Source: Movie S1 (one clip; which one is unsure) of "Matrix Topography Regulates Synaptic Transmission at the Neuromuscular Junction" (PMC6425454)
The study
The authors grow mouse skeletal myotubes, from primary myoblasts or the C2C12 line, on Matrigel-coated poly(urethane acrylate) substrates that are flat or have grooves 200 or 1600 nm wide. They then plate mouse cortical neural stem cells, as neurospheres, on the myotube layer and co-culture them for about 7 days. They test whether substrate topography affects the nerve-muscle interface.

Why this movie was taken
It belongs to the functional test, in which cultures were filmed while glutamate (excitatory neurotransmitter) or curare (acetylcholine receptor blocker) was added. Myotubes without neural stem cells were the control. Cell source, groove width, drug and presence of neural cells are not stated for this clip. Single transmitted-light view on an inverted microscope, no fluorescent marker, black border around the image. Videos were recorded at 30 frames per second; this file has many repeated frames. No clock or scale bar.

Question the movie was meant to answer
Do the myotubes contract, where and how often, and does this change during the recording?

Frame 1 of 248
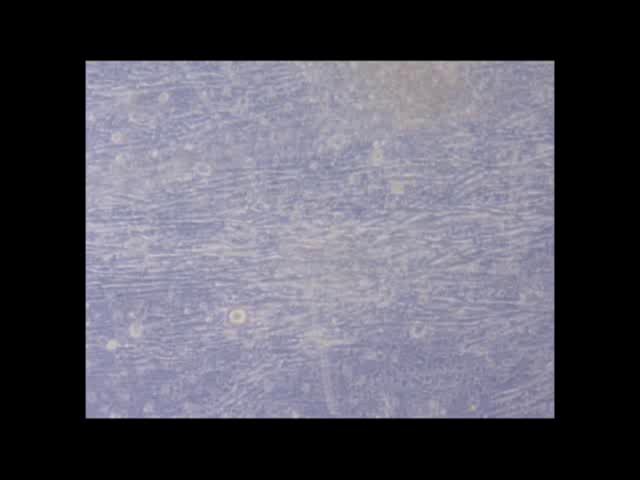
Skeletal myotubes form a dense, nearly confluent sheet here, mostly lying side by side along one axis, with bundles that veer obliquely. Each myotube is a multinucleate cell made by myoblast fusion. Shared alignment would let their pulls add along one direction; it fits guidance by grooves, but crowded myotubes on flat surfaces also align locally, so it doesn't identify the substrate.

In innervated muscle, acetylcholine from a motor ending opens receptors on the myotube, the membrane depolarises, calcium leaves the sarcoplasmic reticulum, and myosin pulls on actin in the sarcomeres. Glutamate should excite neurons upstream of that step, whereas curare should block the receptor itself. Cultured myotubes can also twitch spontaneously, so movement alone wouldn't prove innervation.

The rounded, refractile cells scattered over the sheet are probably loosely attached, dying or unfused cells, though some could be neural. The blurred mass at one edge of the sheet lies out of focus and might be a neurosphere, but without a marker neither neurons nor synapses can be recognised. A single frame shows a structurally assembled muscle layer, not whether it is active. Contraction would appear as brief shortening along the myotubes that tugs neighbours and attached round cells, then relaxes; whole-field drift would not count.

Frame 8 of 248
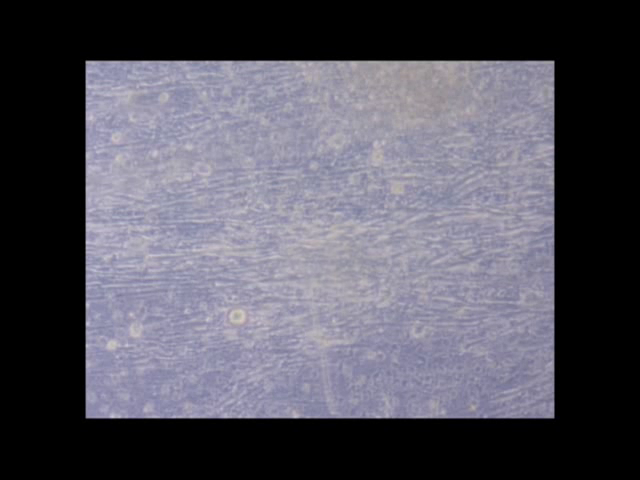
One bundle of myotubes contracts at the end of this interval. It runs obliquely from the centre of the sheet past the small cell cluster, and it lies slack for about 0.2 s at the recording rate; then, by frame 8, its inner and outer ends have moved toward each other. The approach is tiny, about a twentieth of the large round cell's width, or roughly half a percent of the distance between the ends, so it is easy to miss by eye.

Fibres elsewhere and the round cells on them stay put, so this is a local pull and not a shift of the culture. Ends converging on a point between them is what sarcomeres shortening within the bundle would produce, with the surrounding matrix and neighbours limiting how far it can travel. The trigger is not visible: a nerve input, a spontaneous action potential in the fibres, or pacing by a coupled neighbour would look alike.

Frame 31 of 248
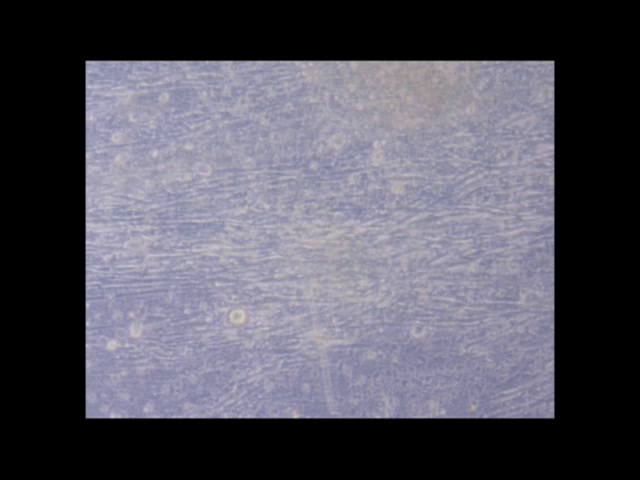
The oblique bundle completes one contraction and starts another. Its ends stay drawn together to about frame 13, slacken halfway over the next images, and are back apart by frame 20, a cycle of roughly 0.4 s at the recording rate. At frame 26 they close again and are still partly closed at the end of the interval, so the two contractions begin about 0.6 s apart.

The stepwise return suits a twitch that fades as calcium is pumped back into the sarcoplasmic reticulum and stretched neighbours pull the bundle to length. Fresh images arrive only about every 0.2 s because of the repeated frames, so the true rise and fall cannot be timed more finely. The straight fibres and the attached round cells around the bundle do not move with it. Most of the sheet is therefore mechanically quiet while one group of fibres works, although force held isometrically in the others would not show.

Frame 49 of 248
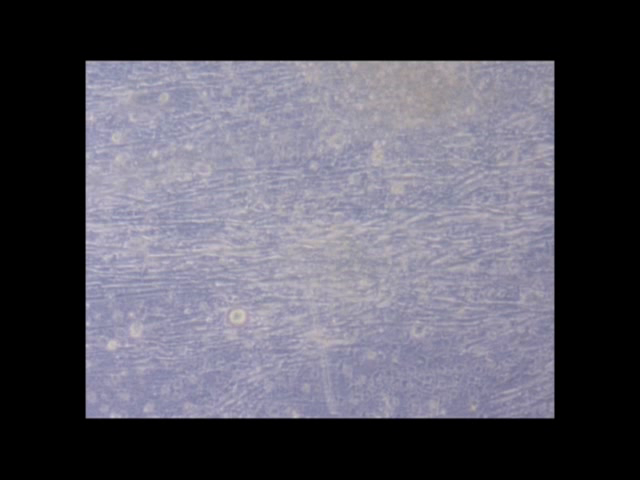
The oblique bundle relaxes and contracts for a third time. Its ends are still partly together at first, part by frame 38, and close again at frame 44, again about 0.6 s after the previous onset at the recording rate. During this third pull the rest of the sheet is almost perfectly still, so the fibres involved stand out as a continuous oblique track, from the centre of the sheet past the small cell cluster.

Three pulls at similar spacing make this a rhythm and not an isolated twitch. Rat myotubes cultured without neurons also contract spontaneously, and groups of them can fire together through electrical coupling, probably at sites of incomplete fusion [PMC5095645]. A few coupled or mechanically linked fibres could thus beat as one unit here without any nerve. Local innervation of the same bundle would give the same picture. No drug addition is marked, so the rhythm cannot be attributed to glutamate.

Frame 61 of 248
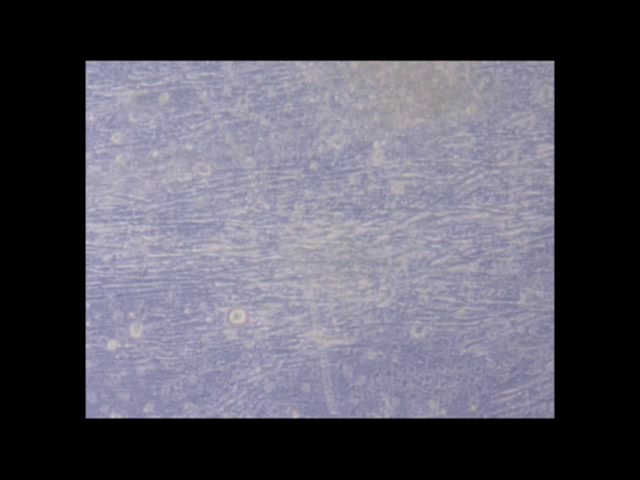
The oblique bundle relaxes from its third contraction. Its ends separate in stages and are back at their resting spacing by frame 61, so this contraction and its relaxation take about 0.6 s at the recording rate. The slow return suits falling calcium and detaching cross-bridges, helped by the recoil of the matrix and the neighbouring fibres. Elsewhere the fibres and the attached round cells hold their places.

The loose specks above the sheet give a clue about the bath. They creep only slightly here. Adding glutamate or curare by pipette often stirs the medium enough to sweep such particles, so no addition is evident in this interval, though a gentle one, or one made before filming, could leave no trace. The rhythm so far, about one contraction every 0.6 s, is best treated as baseline activity whose pharmacological state is unknown.

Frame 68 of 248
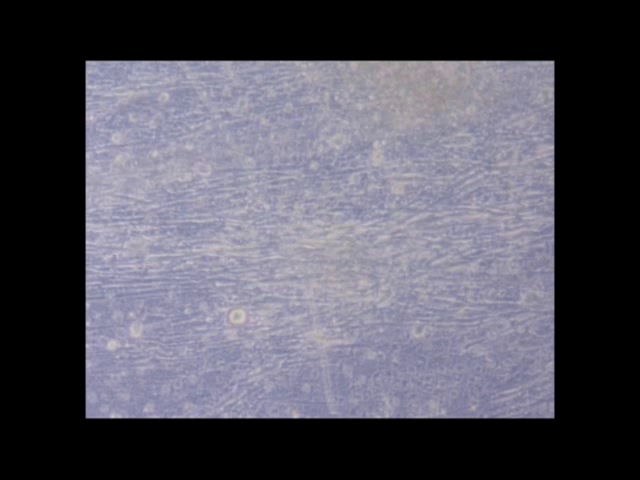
The oblique bundle rests with its ends apart and then contracts for the fourth time at frame 68, about 0.8 s after the previous onset at the recording rate. The pause is slightly longer than the earlier ones, but images arrive only about every 0.2 s, so this need not be a real slowing.

In the same image, blurred dark and bright patches appear along the edge of the sheet that carries the blurred mass, and fibres there look displaced, mostly across their own axis. The effect fades toward the opposite edge, where the sheet is unchanged. Fibres pulling would move along their length, so this is more likely an object entering the light path or a disturbance of the medium's surface bending the light. The converging ends of the oblique bundle are a separate event: they match its earlier contractions, which occurred without any such shading.

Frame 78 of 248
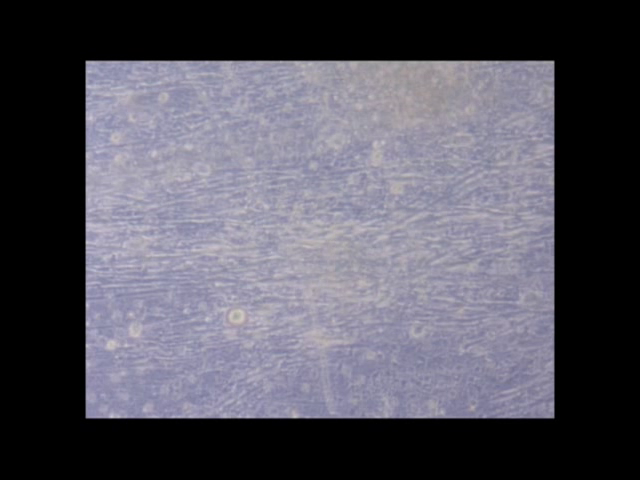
The oblique bundle relaxes from its fourth contraction while the culture is jolted. The bundle is half relaxed once the shading over the sheet edge clears at frame 74, and its ends are fully apart at frame 78, so this cycle took about 0.3 s at the recording rate.

At frame 78 the whole sheet jumps along its main axis by about a twentieth of the large round cell's width. Fibres and attached cells move almost equally across the field, which a contracting bundle could not do, since its pull should fade with distance. In the same step, loose specks above the sheet are swept obliquely by about three round-cell widths. Flow in the medium together with a uniform shift of the sheet points to a knock or a liquid addition, and the shading just before fits something moving above the dish. This could be the moment a drug was added, but nothing identifies one.

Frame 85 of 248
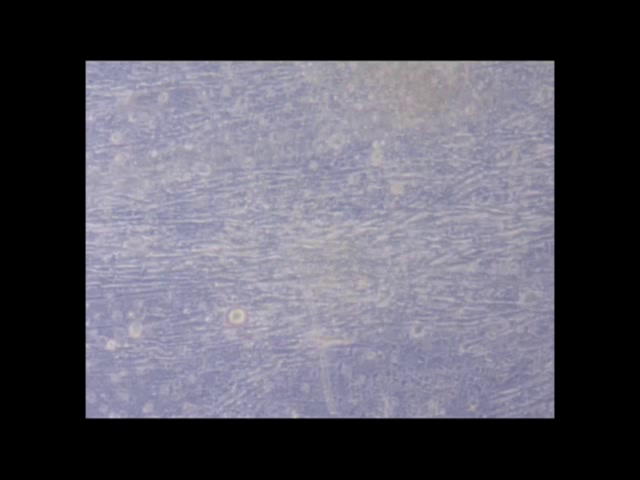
The oblique bundle keeps its rhythm through the jolt. It rests with its ends apart until frame 84 and contracts again at frame 85, a little under 0.6 s after the previous onset at the recording rate. The knock or liquid addition therefore neither stopped the bundle nor visibly reset its timing.

The sheet as a whole holds its shifted position, while the loose specks have begun to drift back from where they were swept, so the medium is still settling above attached cells that are not moving with it. If a drug did enter with the jolt, 0.2 s is probably too short for it to mix and reach its receptors throughout the field. A contraction here thus says little about block or stimulation; it shows that the fibres survived the mechanical disturbance.

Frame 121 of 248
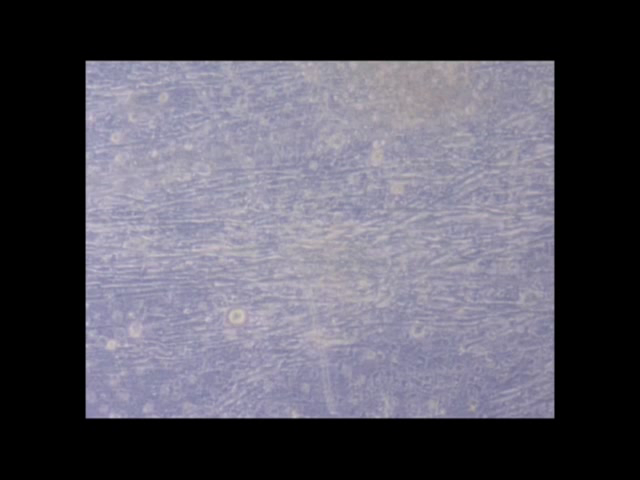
The oblique bundle contracts more weakly here and then pauses. Its ends part at frame 91, close again at frame 103 with a smaller pull than before, and are apart from frame 109 onward, reaching their widest spacing at the end of the interval. Over about 1.2 s at the recording rate only this one new contraction begins, where two would have been expected from the earlier rhythm.

Straight fibres beside the bundle's inner end, nearly still before the jolt, now shift slightly along their own axis between images. They could be newly active, or dragged as tension in the bundle changes.

The loose specks keep drifting slowly back, which shows the medium settling after the jolt. A mechanical response, a change in the solution, or ordinary irregularity of spontaneous firing could each explain the pause. The sheet as a whole keeps its shifted position, so that shift is passive.

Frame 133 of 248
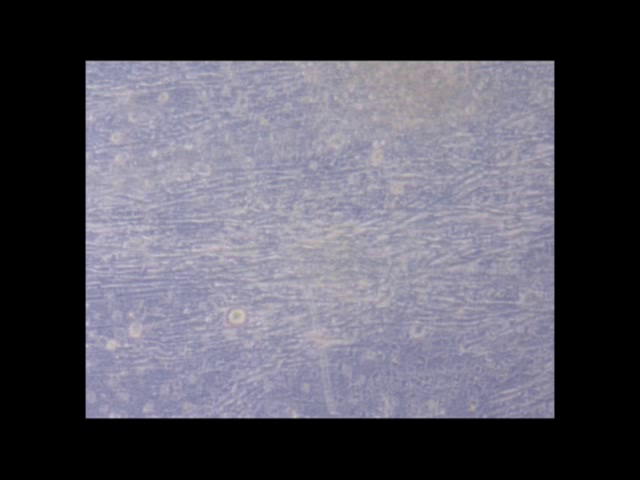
The oblique bundle ends its pause with a strong contraction. Its ends stay wide apart until frame 131 and then draw together at frames 132-133, about as far as in the first contractions. Roughly 1 s at the recording rate separates this onset from the weak one before it, the longest gap so far.

The strong return shows that the fibres remained excitable and their contractile machinery was intact. If the jolt brought in an acetylcholine receptor blocker, it has not silenced this bundle about 1.8 s later, although mixing may be incomplete and contractions driven by the fibre's own action potentials would not need the receptor. Fibres away from the bundle and the attached round cells hold their spacing, so the pull is still confined to the oblique track and its immediate neighbours.

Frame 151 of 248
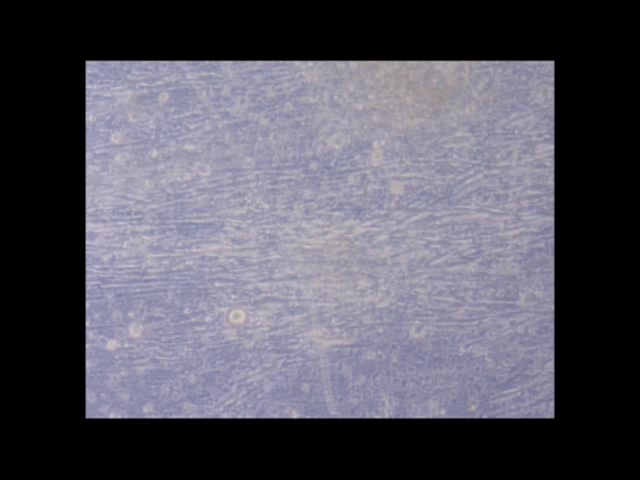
The oblique bundle contracts twice in quick succession. It holds its previous pull to frame 137, relaxes, shortens strongly again at frame 144, and is fully slack by frame 150. The onsets are about 0.4 s apart at the recording rate, faster than the 0.6-0.8 s before the jolt, although images only every 0.2 s could hide still quicker beats. The straight fibres beside its inner end shift with it, so the moving patch is broader than at the start.

The blurred mass and the fibres seen through it show no such movement, though its poor focus would hide small ones. If it is a neurosphere, its neurites could still reach the bundle unseen. Cortical neural stem cells typically yield glutamatergic and GABAergic neurons rather than motor neurons, so cholinergic drive can't be assumed. Spontaneous firing passed between coupled fibres remains a sufficient explanation.

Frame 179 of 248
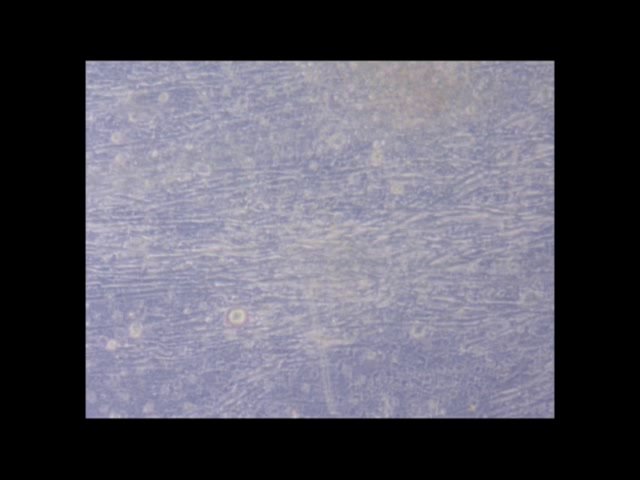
The oblique bundle goes through a weaker spell and then recovers. Its ends draw together only partly around frames 156 and 168, relaxing between, and close clearly again at frame 179. Partial pulls could mean that fewer fibres joined in or that less calcium was released, but a full twitch whose peak fell between images would look the same.

The straight fibres beside the inner end keep shifting along their own axis, and not always in step with the oblique bundle. If they were only being dragged, they should follow its pull; moving out of step suggests some contract on their own. Other straight fibres and the round cells stay still.

Curare doesn't directly stop contractions that arise from a myotube's own action potentials, because it blocks only the acetylcholine receptor. Continued beating therefore neither shows nor excludes receptor block.

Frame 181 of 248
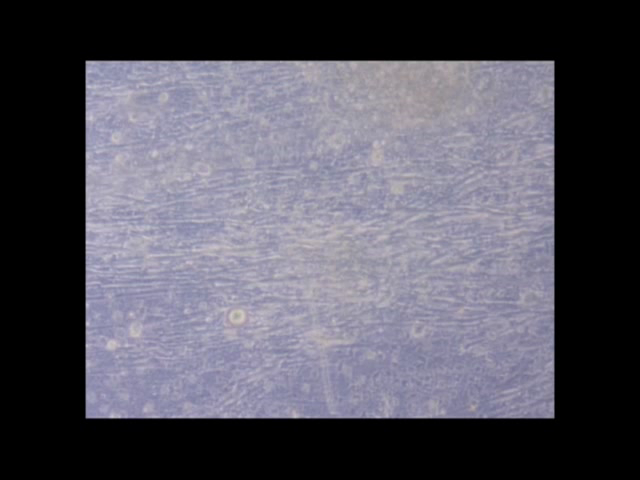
The oblique bundle is still contracted over these two frames, about 0.07 s at the recording rate. Its ends remain drawn together, and they look slightly closer at the end, though the whole image sharpens at the same moment, so that small extra approach may be encoding.

A cultured twitch usually lasts longer than this interval, so a held pull is expected: calcium released from the sarcoplasmic reticulum keeps cross-bridges cycling until the pumps lower it again. The round cells and straight fibres farther from the bundle keep their positions, which again marks this as local force and not movement of the dish.

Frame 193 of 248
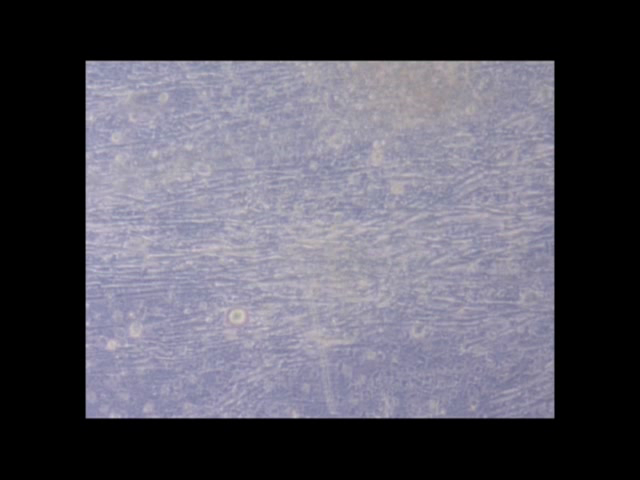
The oblique bundle relaxes and begins a further, smaller pull. Its ends stay together to about frame 184, part at frame 185, and move partly together again at frame 191. The onsets are about 0.4 s apart at the recording rate, so the bundle is back to the quick spacing it showed after its pause.

One contraction follows another with a clear return to length between them, which shows that calcium is being cleared well enough for the fibres to relax at this pace; a fused, sustained contraction is not developing. Images arrive only every 0.2 s, so an alternation of contracted and relaxed images is the fastest rhythm this record can show, and the true rate could be higher. Away from the bundle and its immediate neighbours, the sheet remains still.

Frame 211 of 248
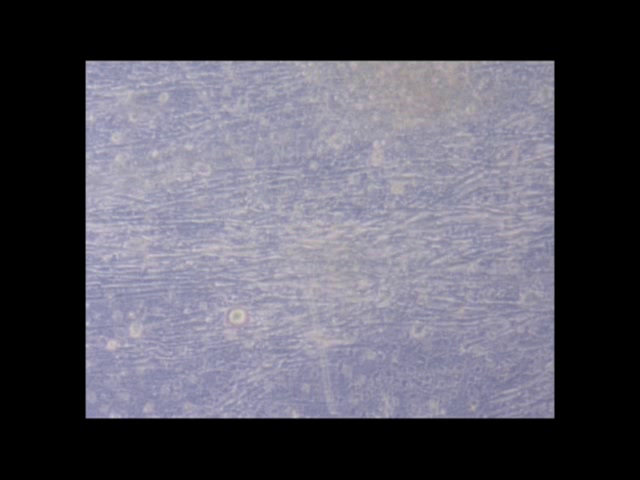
The oblique bundle completes another full cycle. It is slack at frame 197, contracts strongly at frame 203, and has recovered its length by frame 209, so contraction and recovery fit within about 0.2-0.4 s at the recording rate. Recovery this complete means the calcium pumps and the recoil of stretched neighbours keep pace with the beating.

The straight fibres beside its inner end shift along their axis during this pull, this time in the opposite direction from some earlier pulls. That change of direction is hard to explain by simple dragging and suggests separate fibres pulling at different times on a shared attachment. The round cells away from this patch do not move. Neural drive and drug state are still unknown.

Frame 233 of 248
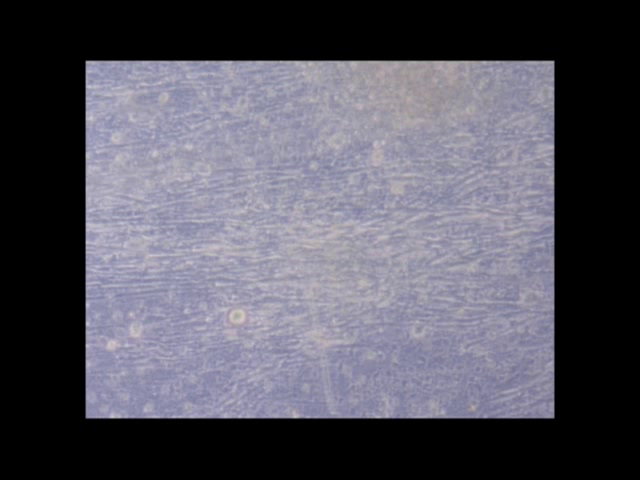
The oblique bundle contracts strongly once more and starts a weaker pull. Its ends close at frame 215, slacken partway at frame 221, are fully apart at frame 226, and begin to approach again at frame 232. The strong pull follows the previous one by about 0.4 s at the recording rate, and the two-step relaxation resembles the first contractions of the recording.

The bundle has thus gone on beating for about 5 s since the jolt, at least as often as before it apart from the 1 s pause. That argues against rapid, complete silencing of whatever drives these fibres. It doesn't show stimulation by glutamate: the spacing is close to the limit set by the image rate, and spontaneous rhythms in culture vary on their own. Most other fibres in the view still show no shortening.

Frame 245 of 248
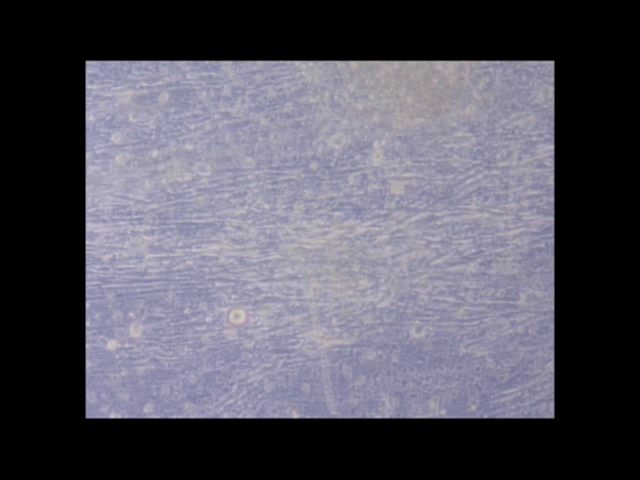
The oblique bundle relaxes from its weak pull at frame 238 and begins another partial one at frame 244, so it is still active as the clip nears its end. The large round cell, the small cell cluster and the bright fibre segment between them stay in place, as they have through every contraction; these landmarks lie off the active track, so watching them alone would suggest a silent culture.

The answer for this clip is that contraction is present but confined to one oblique bundle, from the centre of the sheet past the small cell cluster, and to the straight fibres beside its inner end. About 16 pulls can be counted in 8 s, 11 clear and 5 partial. Other fibres may be unexcited, immature or pulling isometrically. Deciding whether nerve or muscle sets the rhythm would take calcium imaging, a faster camera, and a drug addition whose time and identity are recorded.

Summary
Skeletal myotubes form a dense sheet, mostly aligned along one axis with some oblique bundles. One oblique bundle, running from the centre of the sheet past the small cell cluster, contracts repeatedly throughout the 8.3 s (at the recording rate). Each time its two ends draw together by about a twentieth of the large round cell's width, roughly half a percent of the distance between them, and then part again, while most of the sheet and the attached round cells stay still. Sarcomere shortening within the bundle, followed by calcium reuptake and recoil, is the natural explanation; the calcium and the trigger are not visible.

At 2.3-2.6 s (frames 68-78) the culture is disturbed. Blurred shading crosses one edge of the sheet, then the whole sheet jumps along its main axis and loose specks in the medium are swept about three round-cell widths before drifting back. This could be a knock or a liquid addition. The uniform jump is passive: the sheet drifts slowly in one direction before and after it, and by the end that drift has brought the sheet almost back to its starting place.

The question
Yes, myotubes contract. The site is the oblique bundle (ends converging at frames 8, 44, 134, 146, 206 and 218; apart at frames 5, 40, 65, 124, 153 and 212), joined by straight fibres beside its inner end. About 16 pulls can be counted, 11 clear and 5 partial. Before the disturbance, four begin 0.6-0.8 s apart. Afterwards one comes on time, then a weak one, then a gap of about 1 s, and from frame 132 onsets come about every 0.4 s. Fresh images arrive only every 0.2 s, so that spacing is the fastest this record can show and the apparent speeding is uncertain. The broader active patch after the disturbance is clearer. No drug, neural cell or condition is identified, so neither glutamate, curare nor innervation can be credited. Continued beating argues against rapid, complete silencing.

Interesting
1. After the disturbance, straight fibres beside the bundle's inner end move more than twice as much as before, sometimes out of step with it, while distant fibres do not change. They may have been recruited by a drug or by mechanical stimulation, or spontaneously. I am confident in the extra movement, not in its cause. Calcium imaging with a marked drug addition and a vehicle control would separate these.

2. The active bundle is oblique, and the well-aligned straight fibres elsewhere do not visibly shorten. Rat myotubes cultured without neurons can also contract spontaneously and fire together through electrical coupling [PMC5095645], so this may be one coupled group that is mature or free enough to move. Aligned fibres pulling isometrically are another possibility. Sarcomere staining and direct electrical stimulation would test it.

3. A pale, straight strand crosses the fibre axis below the bright fibre segment throughout. It could be a neurite bundle, a stray cell process or a substrate scratch. My confidence that it is neural is low. βIII-tubulin staining, with acetylcholine receptors labelled by bungarotoxin, would show whether it is an axon and whether it reaches the contracting fibres.

